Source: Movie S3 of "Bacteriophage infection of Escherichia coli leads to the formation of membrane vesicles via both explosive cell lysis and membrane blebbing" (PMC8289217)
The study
The authors add the lytic phage T4 or T7 to liquid cultures of E. coli K-12 strain MG1655, then use time-lapse phase-contrast, live super-resolution and electron microscopy to examine the cells and ask whether phage infection is associated with the formation of membrane vesicles.

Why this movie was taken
It belongs to the basic population-level description, alongside matching movies of T4- and T7-treated cells. Here the bacteria received phage buffer (10 mM Tris-HCl, 8 mM MgSO4) with no phage, as the negative control. Cells from early log phase culture were spotted on LB nutrient medium solidified with gellan gum and imaged at 37 °C. Single panel, phase contrast, no fluorescent marker. The key for this image set is: black thin rods are live bacteria; grey, ghosted shapes would be lysed cells. One frame per minute for 1 h; the clock is printed at top left (0 to 60 min). Scale bar 20 µm according to the matching figure (not labelled in the frames).

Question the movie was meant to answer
What happens to the bacteria in the field over one hour under these imaging conditions when no phage is added?

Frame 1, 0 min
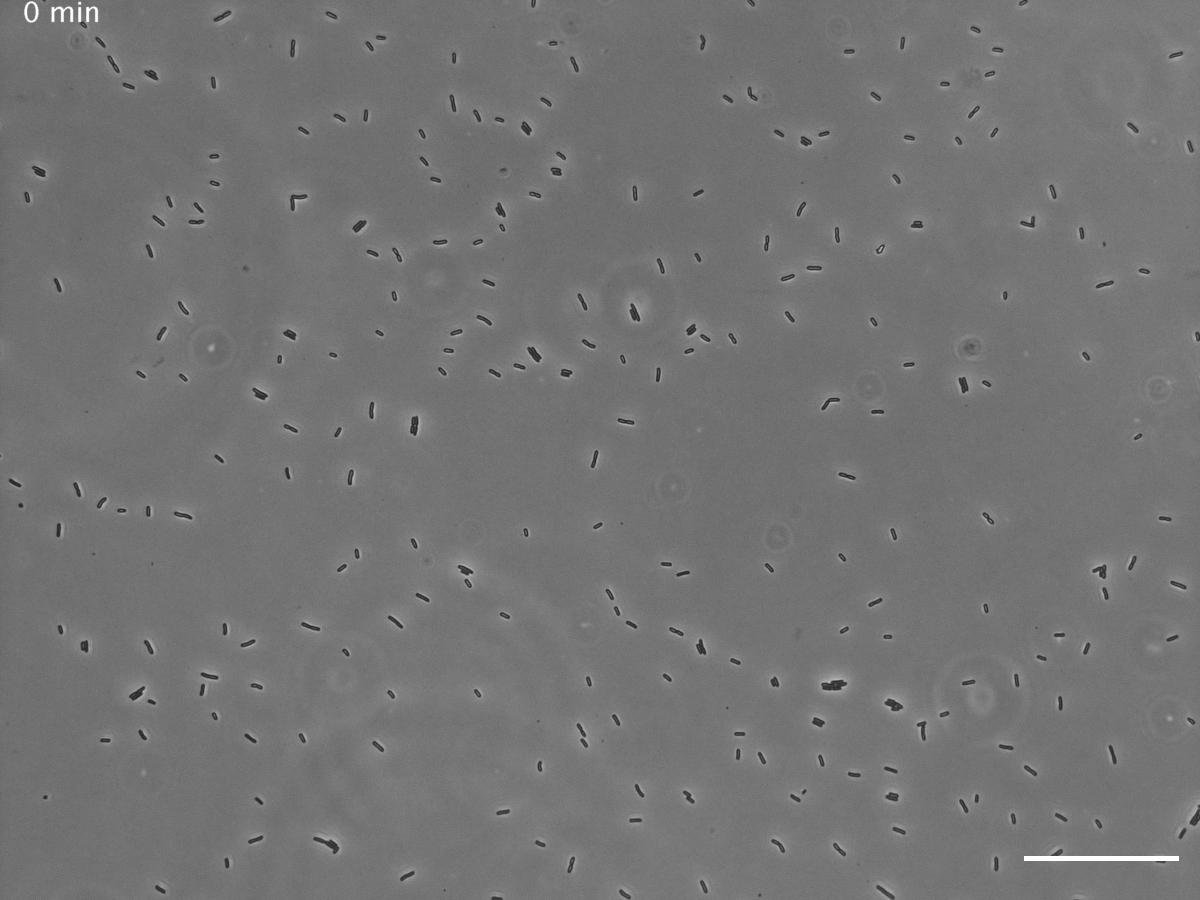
These are E. coli MG1655 cells in early log phase, just moved from liquid culture onto warm LB gellan gum and given buffer instead of phage. Each rod is a self-contained growth unit. From other work, MreB-guided synthesis inserts peptidoglycan along the side wall so the cell elongates at nearly constant width, while chromosomes replicate and segregate and an FtsZ ring at midcell directs septum formation. In rich medium at 37 °C, a doubling takes roughly 20 to 30 minutes. An intact envelope keeps the cytoplasm packed with protein and ribosomes, and that density makes a live cell dark in phase contrast; a lysed cell would lose its contents and turn grey.

At the start nearly all cells are dark and sharply bounded, so their envelopes appear intact. They are sparsely scattered, about 1.1 to 2.3 µm long by the scale bar, and at mixed stages of the cell cycle: short rods are probably newborn, longer ones are nearing division, and a few are pinched at midcell. Some lie side by side in small clumps, probably sisters or cells that settled together. One isolated cell has a pale interior and may be damaged, or merely tilted or out of focus. One faint grey streak on the left could be the remains of a cell lysed before mounting. The hour ahead tests whether mounting and imaging alone permit growth or cause lysis.

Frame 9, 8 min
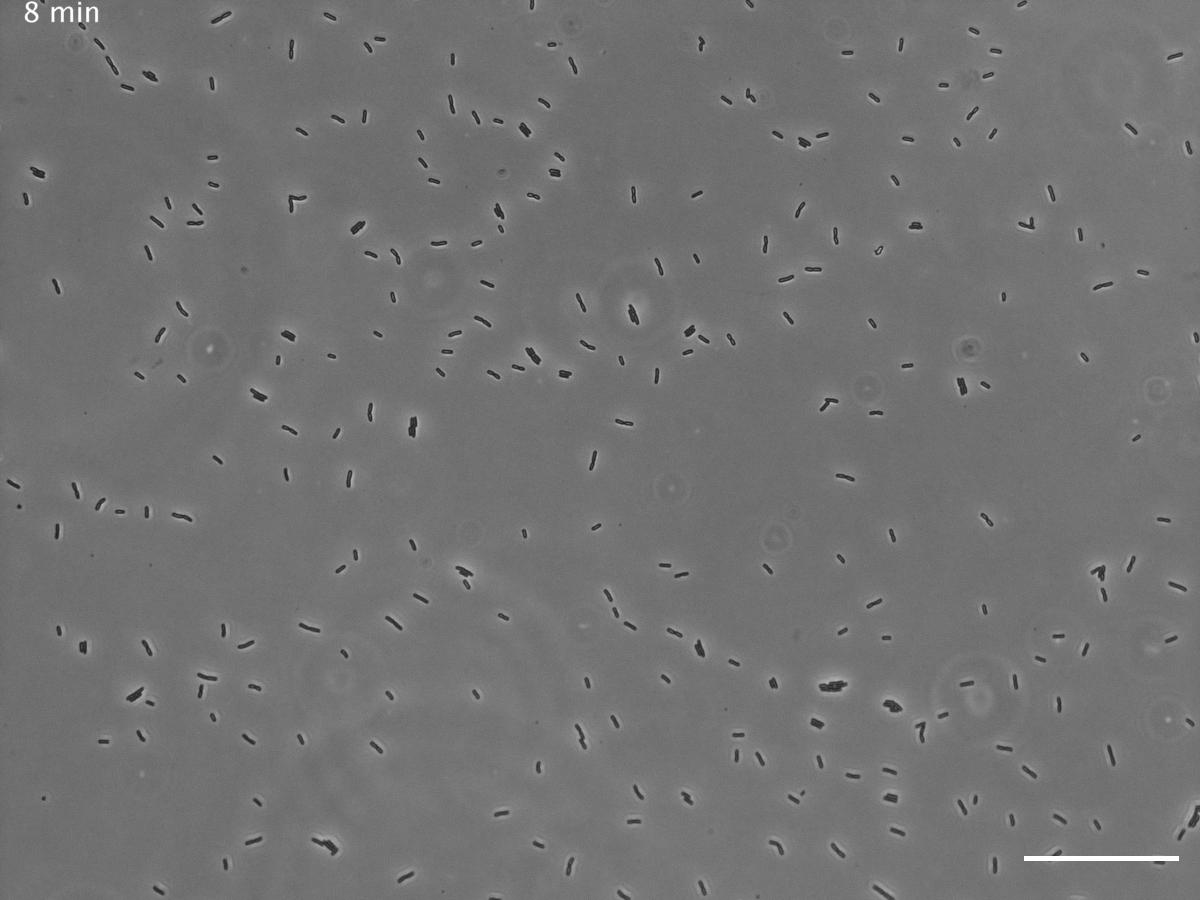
The cells remain intact and are already growing. Undivided rods lengthen by about a tenth in these 8 minutes, 0.1 to 0.2 µm each, and total cell area rises by about a seventh, so mass is doubling roughly every 40 to 50 min. A population doubling every 20 to 30 minutes should have gained a fifth to a third. Side-wall synthesis therefore carries on after the move from shaken liquid to gel, but at about half the speed expected in rich medium. Slower oxygen supply, a cooler pad or the surface itself could be responsible; the movie cannot say which.

A few cells near division do change. One bent rod right of centre becomes two rods meeting at an angle by about 3 to 4 min. This is probably the last step of septation, when amidases cut the shared peptidoglycan and the daughters pivot apart, but two touching cells slipping would look similar.

No dark rod turns into a grey ghost, so mounting has not caused visible lysis. The isolated pale cell stays pale and does not grow while its neighbours do, which favours damage over defocus.

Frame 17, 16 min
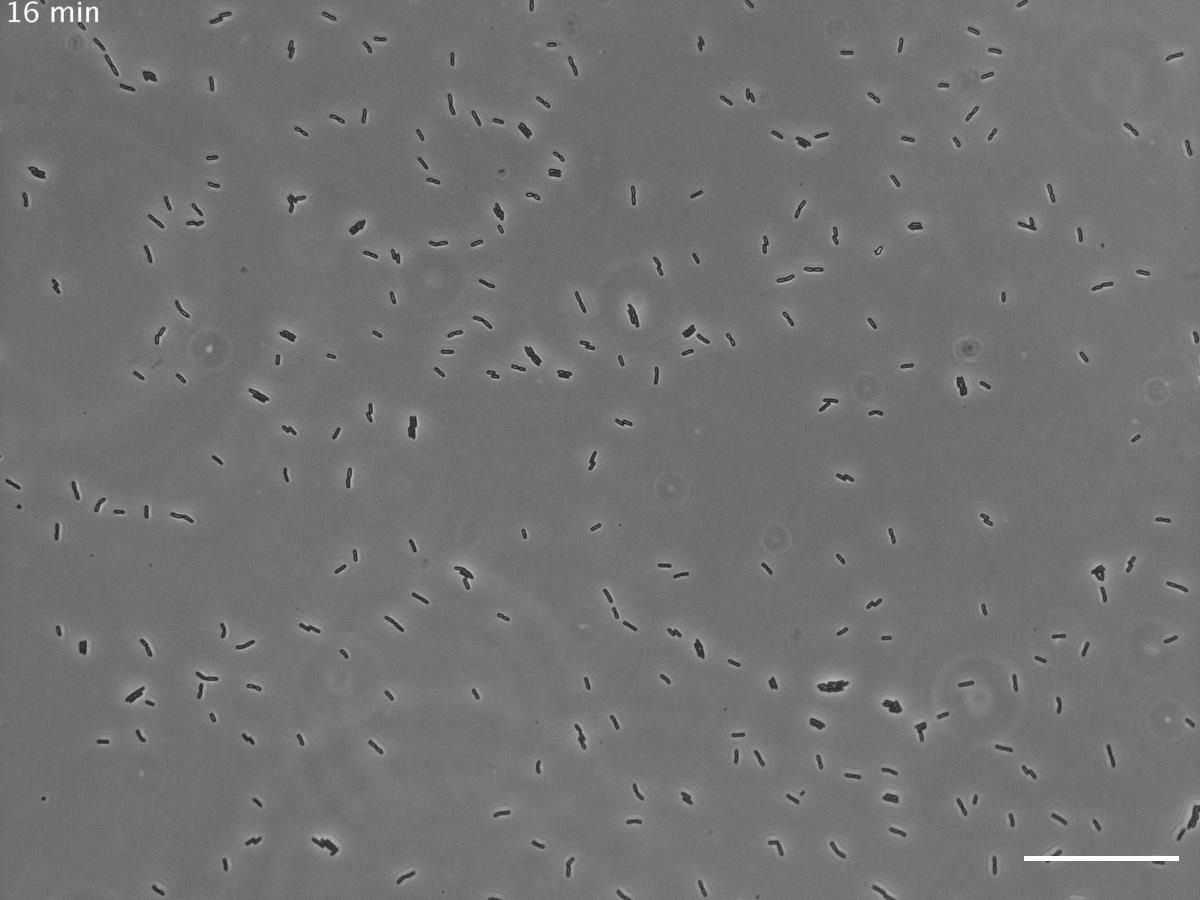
The population is now dividing asynchronously. About twenty formerly single rods scattered across the field have become two offset daughters, at different minutes as expected for cells of mixed age. The rods that split were among the longest at mounting, about 2 µm, so division follows size. In many pairs the daughters do not stay end to end: once the septum parts, one slips partly alongside the other, giving a stepped outline. E. coli K-12 sisters on LB agar do the same after their first division (PMC2818839). Growing sisters pushing against each other may buckle, and attachment of the cells to the gel may help here. One arm of the V-shaped group in the upper left also splits, making three cells.

Rods that have not divided keep lengthening and are now about a quarter longer than at mounting, the same rate as in the first 8 minutes. The early divisions therefore accompany steady mass gain; few cells have yet reached the size to divide.

No dark rod has become a ghost. Several interiors look paler, but their outlines stay sharp, so focus is likelier than lost cytoplasm.

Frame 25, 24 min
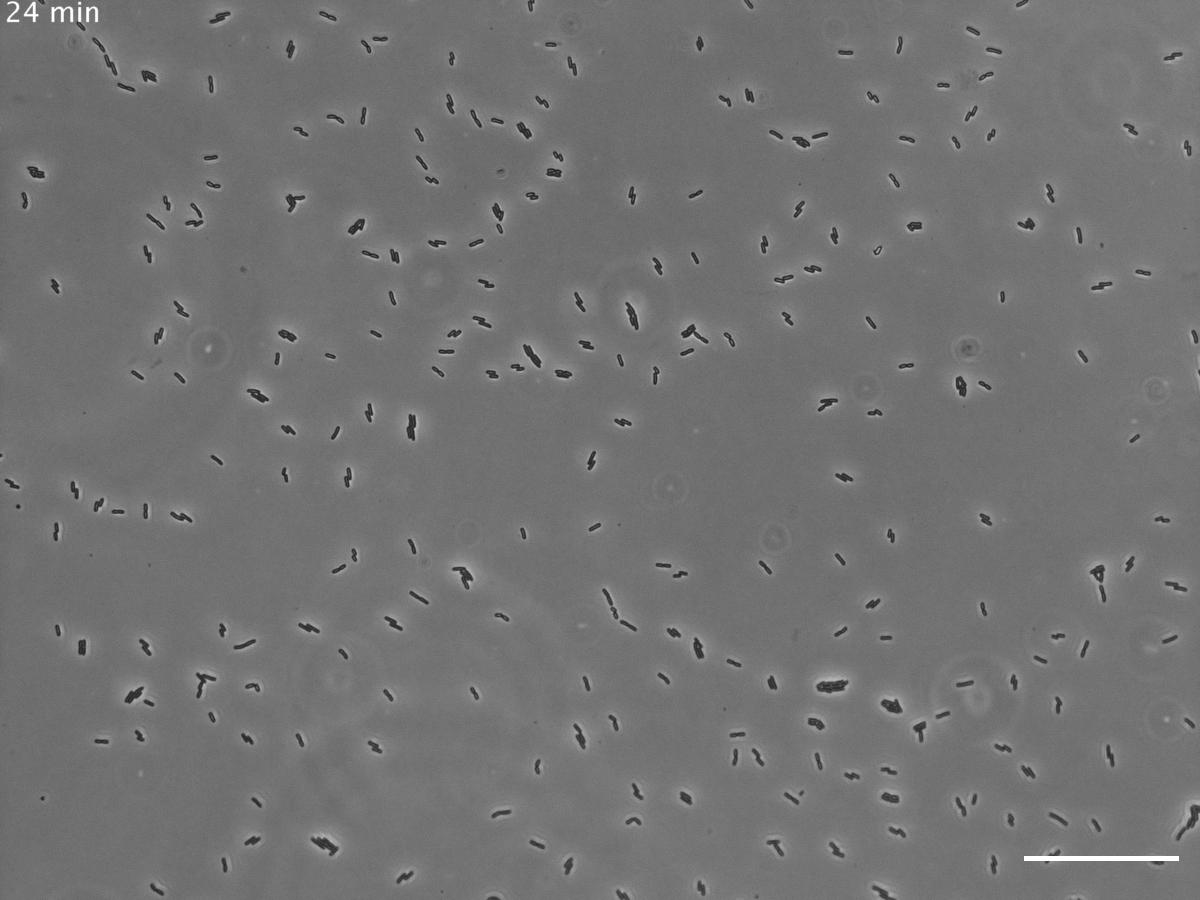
The population keeps dividing: about fifty more single rods become offset sister pairs, still asynchronously, so nearly half of the founders have now divided. Undivided rods, including the shortest, continue to elongate and are about two fifths longer than at mounting, and total cell area is up by nearly half. Cell number and mass are thus rising together, and the daughters are short simply because each receives half of a rod of about 2.3 µm.

The sisters slip quickly at first: one rod left of centre is straight at 19 min and stepped at 20 min, and the pair ends up spanning less length than its mother. Growth at even full speed would add only about 0.1 µm in that minute, so pushing during that minute cannot drive the slip. In other work, E. coli cells adhere mostly by their old poles, so elongation between two anchored ends puts sisters under tension (PMC5856753). Cutting the septum could release such stored strain here, although capillary pull or sister adhesion would look similar.

Interiors that looked paler at 16 min are solidly dark again, supporting a focus effect. No new ghosts appear, and the one pale cell is unchanged.

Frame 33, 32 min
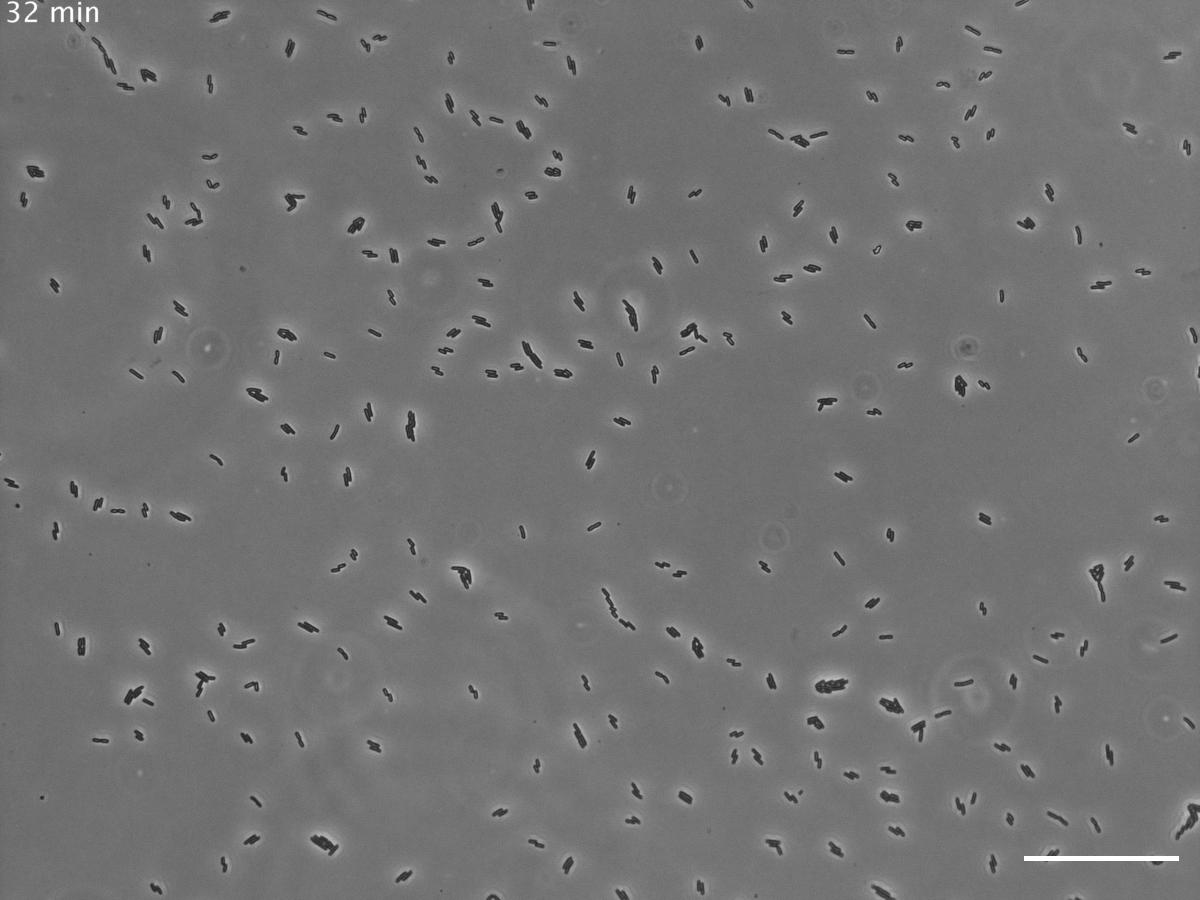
The first round of division is now spreading to cells that were younger at mounting: about forty rods still single at 24 min have become stepped sister pairs, so roughly two thirds of the founders have divided. They include several in the upper left and two in the middle of the field. These rods started shorter, about 1.5 µm, and grew by some 40% before splitting, so each cell cuts its septum on its own schedule once it is long enough. The pairs formed earlier stay together, and many now overlap more fully into compact two-cell packets. Their end-to-end span stays nearly fixed while their area keeps rising, so much of the later overlap comes from each sister elongating alongside the other; a lateral pull is not needed to explain it.

Total cell area is now about 1.6 times the start, the same steady rate as before. I see no clear second division among the new daughters, as expected if each must first regrow to its mother's length at a doubling time above 40 min.

Slightly paler centres in some rods keep sharp, dark edges, more likely focus than lost cytoplasm. No new ghost appears, so envelopes remain intact.

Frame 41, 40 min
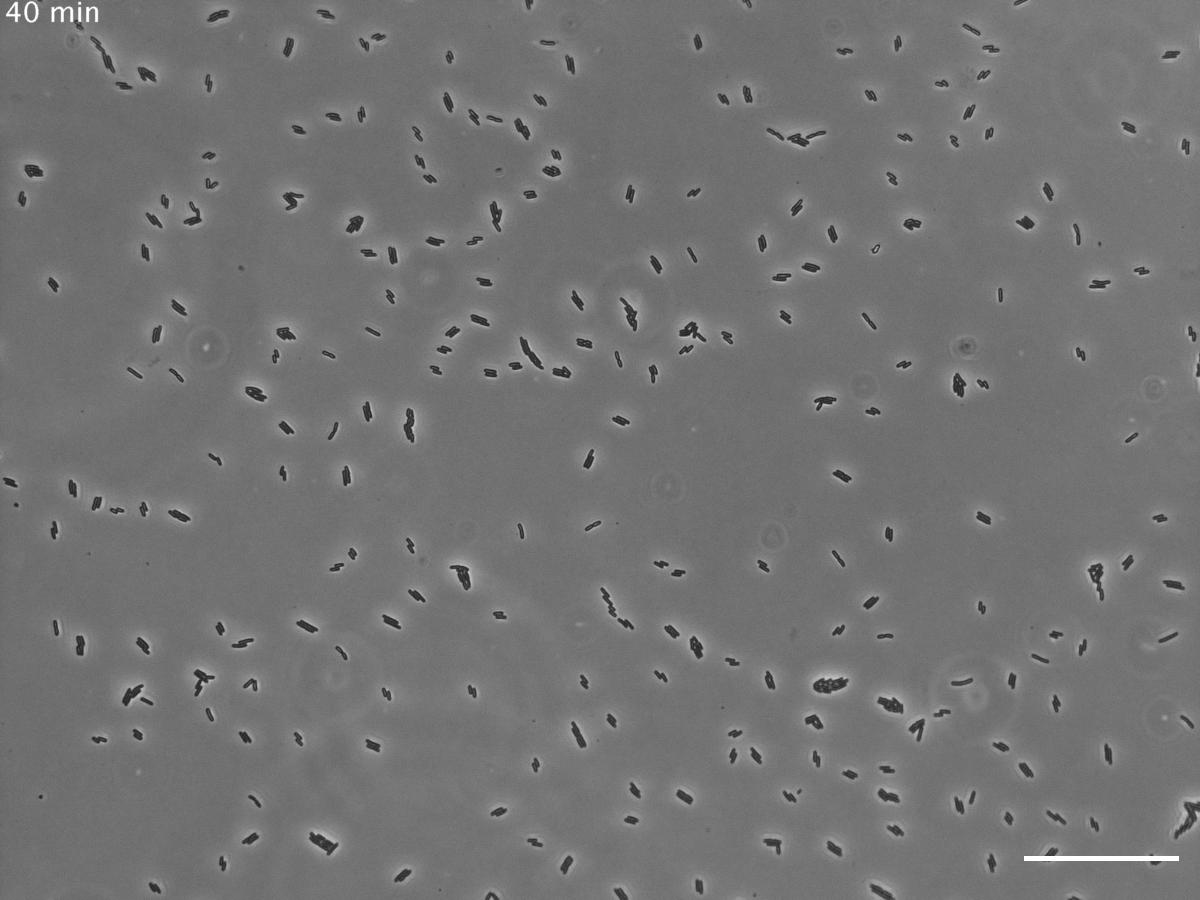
First-round divisions continue at a high rate, now reaching rods that have stayed single for over half an hour. About thirty-five become stepped sister pairs, bringing the divided share to more than four fifths. In the upper left, one short rod has split by about 35 min and another by about 39 min. The rods splitting now began at only about 1.3 µm and lengthened by some 60% first, so they were probably newborn at mounting. Members of existing groups divide too: the tail of the Y-shaped group on the right and the lower part of a long pair near the centre break into shorter cells, so local cell number rises without much spread.

Older pairs settle into more complete side-by-side packets, mostly because both sisters lengthen past each other within a nearly constant span. Wall synthesis continues unabated: total cell area is now almost 1.9 times the start. I see no clear second division in the isolated pairs. At the speed expected in rich medium, pairs formed by 16 min should be near that division, so its absence fits the slower doubling time of 40 to 45 min. The minority of rods still single were among the shortest at mounting.

No dark rod loses its contents, and the originally pale cell is unchanged, so there is still no visible lysis without phage.

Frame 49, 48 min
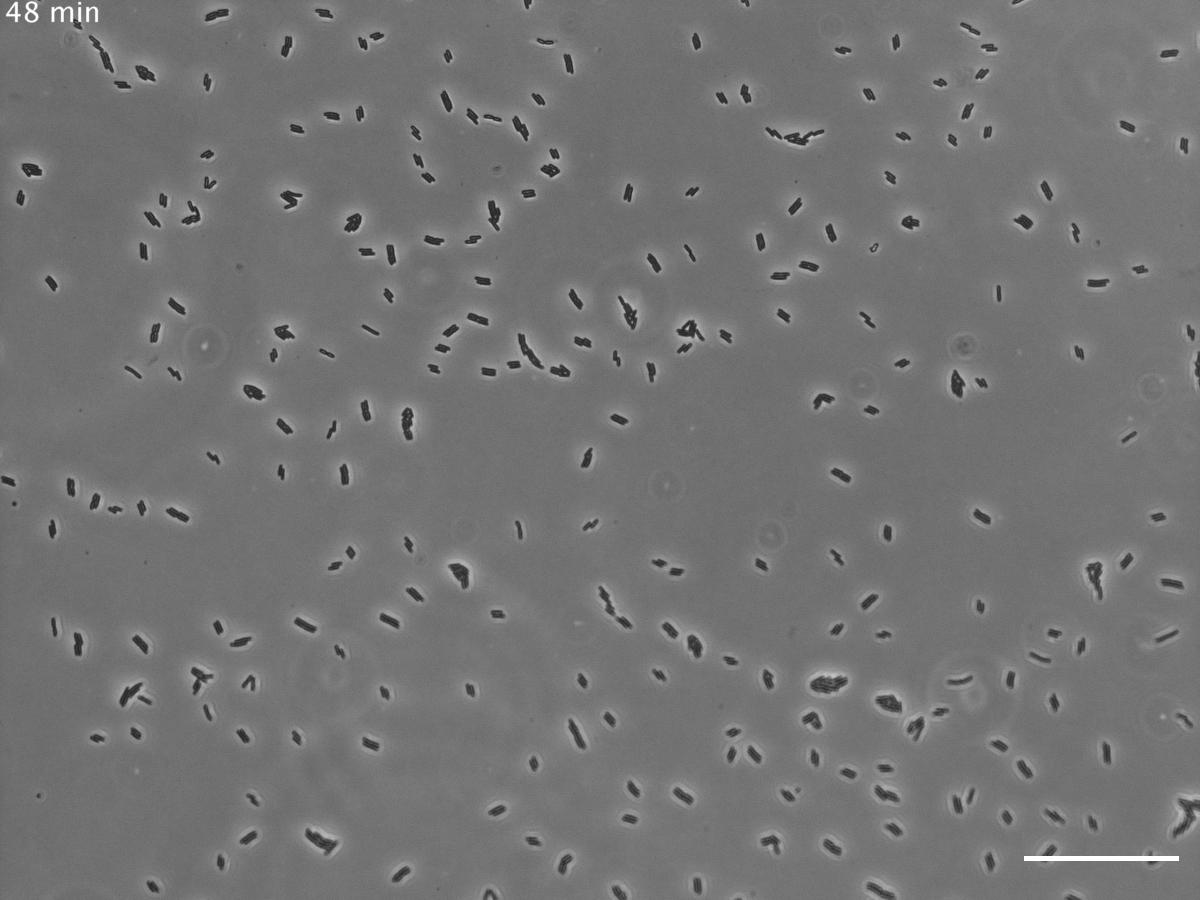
Late first-round divisions continue. A dozen or so rods that were still single at 40 min become stepped sister pairs, among them two near the left (one straight, one gently bent, both split by about 44 min) and several on the right. About as many remain undivided. Those cells have gone 48 minutes without dividing, but they have not stalled: most began at only 1.0 to 1.6 µm, they have nearly doubled in length, and they elongate as fast as the rest. A newborn cell at this growth rate would need about that long to reach division length, so their lateness is mostly explained by birth size and slow overall growth.

Groups also tighten: a protruding cell in the lower-centre clump folds against its neighbours, a branched group to the right bends into a compact chevron, and the largest clump develops a smoother outline. This fits growing, attached cells pressing on one another and aligning, possibly helped by adhesion or capillary pull.

A few older pairs look more ragged, possibly from starting a second division, but individual septa cannot be resolved. Total cell area has just passed twice the starting value. No dark rod becomes a ghost, so envelopes still hold without phage.

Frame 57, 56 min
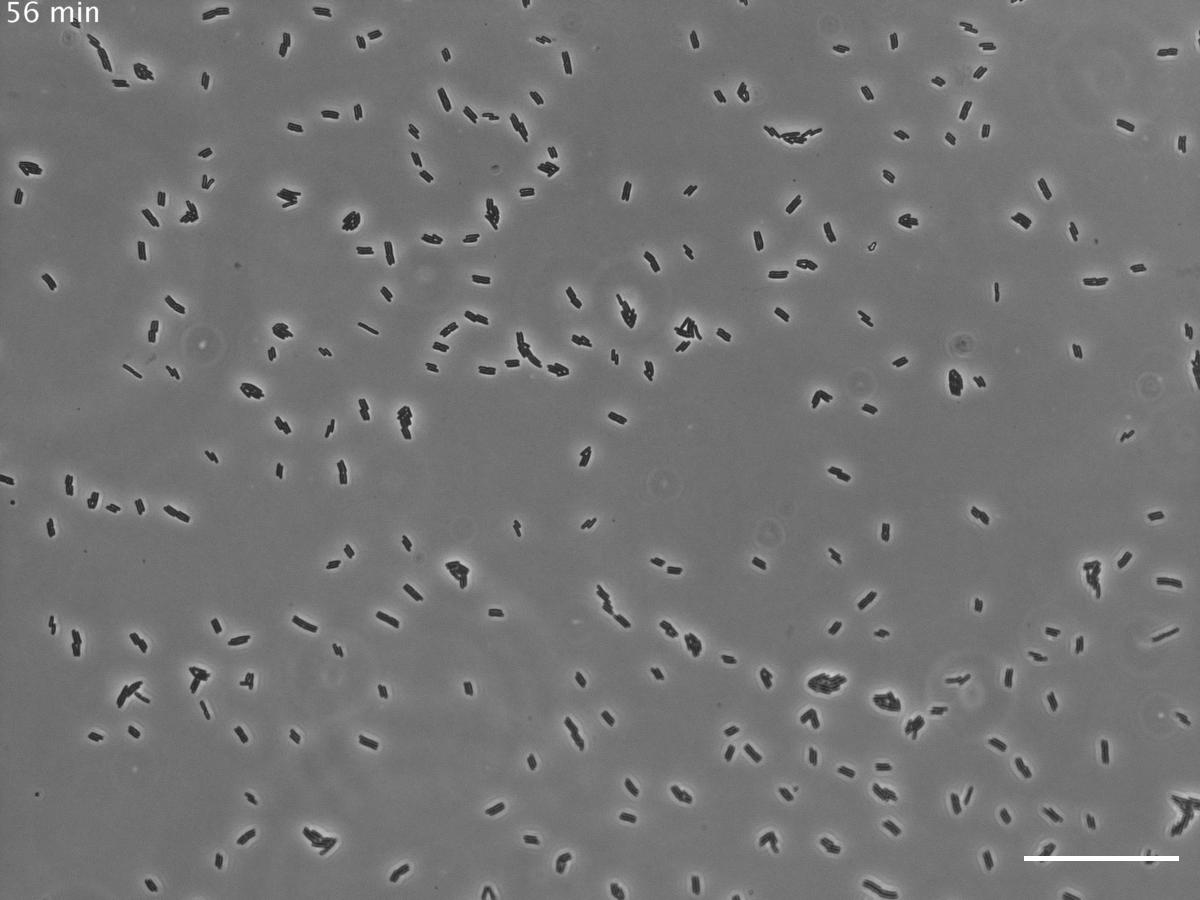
The population now appears to be entering its second round of division while the slowest cells finish their first. Several compact two-cell packets lose their straight sides and become notched or bent. One right of centre goes from a plain block to a stepped one between 48 and 49 min, and others in the left and lower-right parts of the field follow. The kink usually crosses the whole packet near its middle, as if both sisters were cutting their septa at about the same time, although sister slippage could look similar. The timing fits: pairs formed at 10 to 16 min have had about 40 min, one doubling time at this rate. Many packets are now about a third longer than the founder was at mounting and two cells wide, so the daughters have fully regrown, and total cell area is about 2.4 times the start. Growth has stayed close to exponential.

Late first divisions continue in several rods, three of them on the right between about 50 and 52 min. A few stay single but keep elongating, so they are late in dividing, not arrested in growth.

No dark rod becomes a ghost and the original pale cell is unchanged, so without phage the cells keep multiplying with intact envelopes.

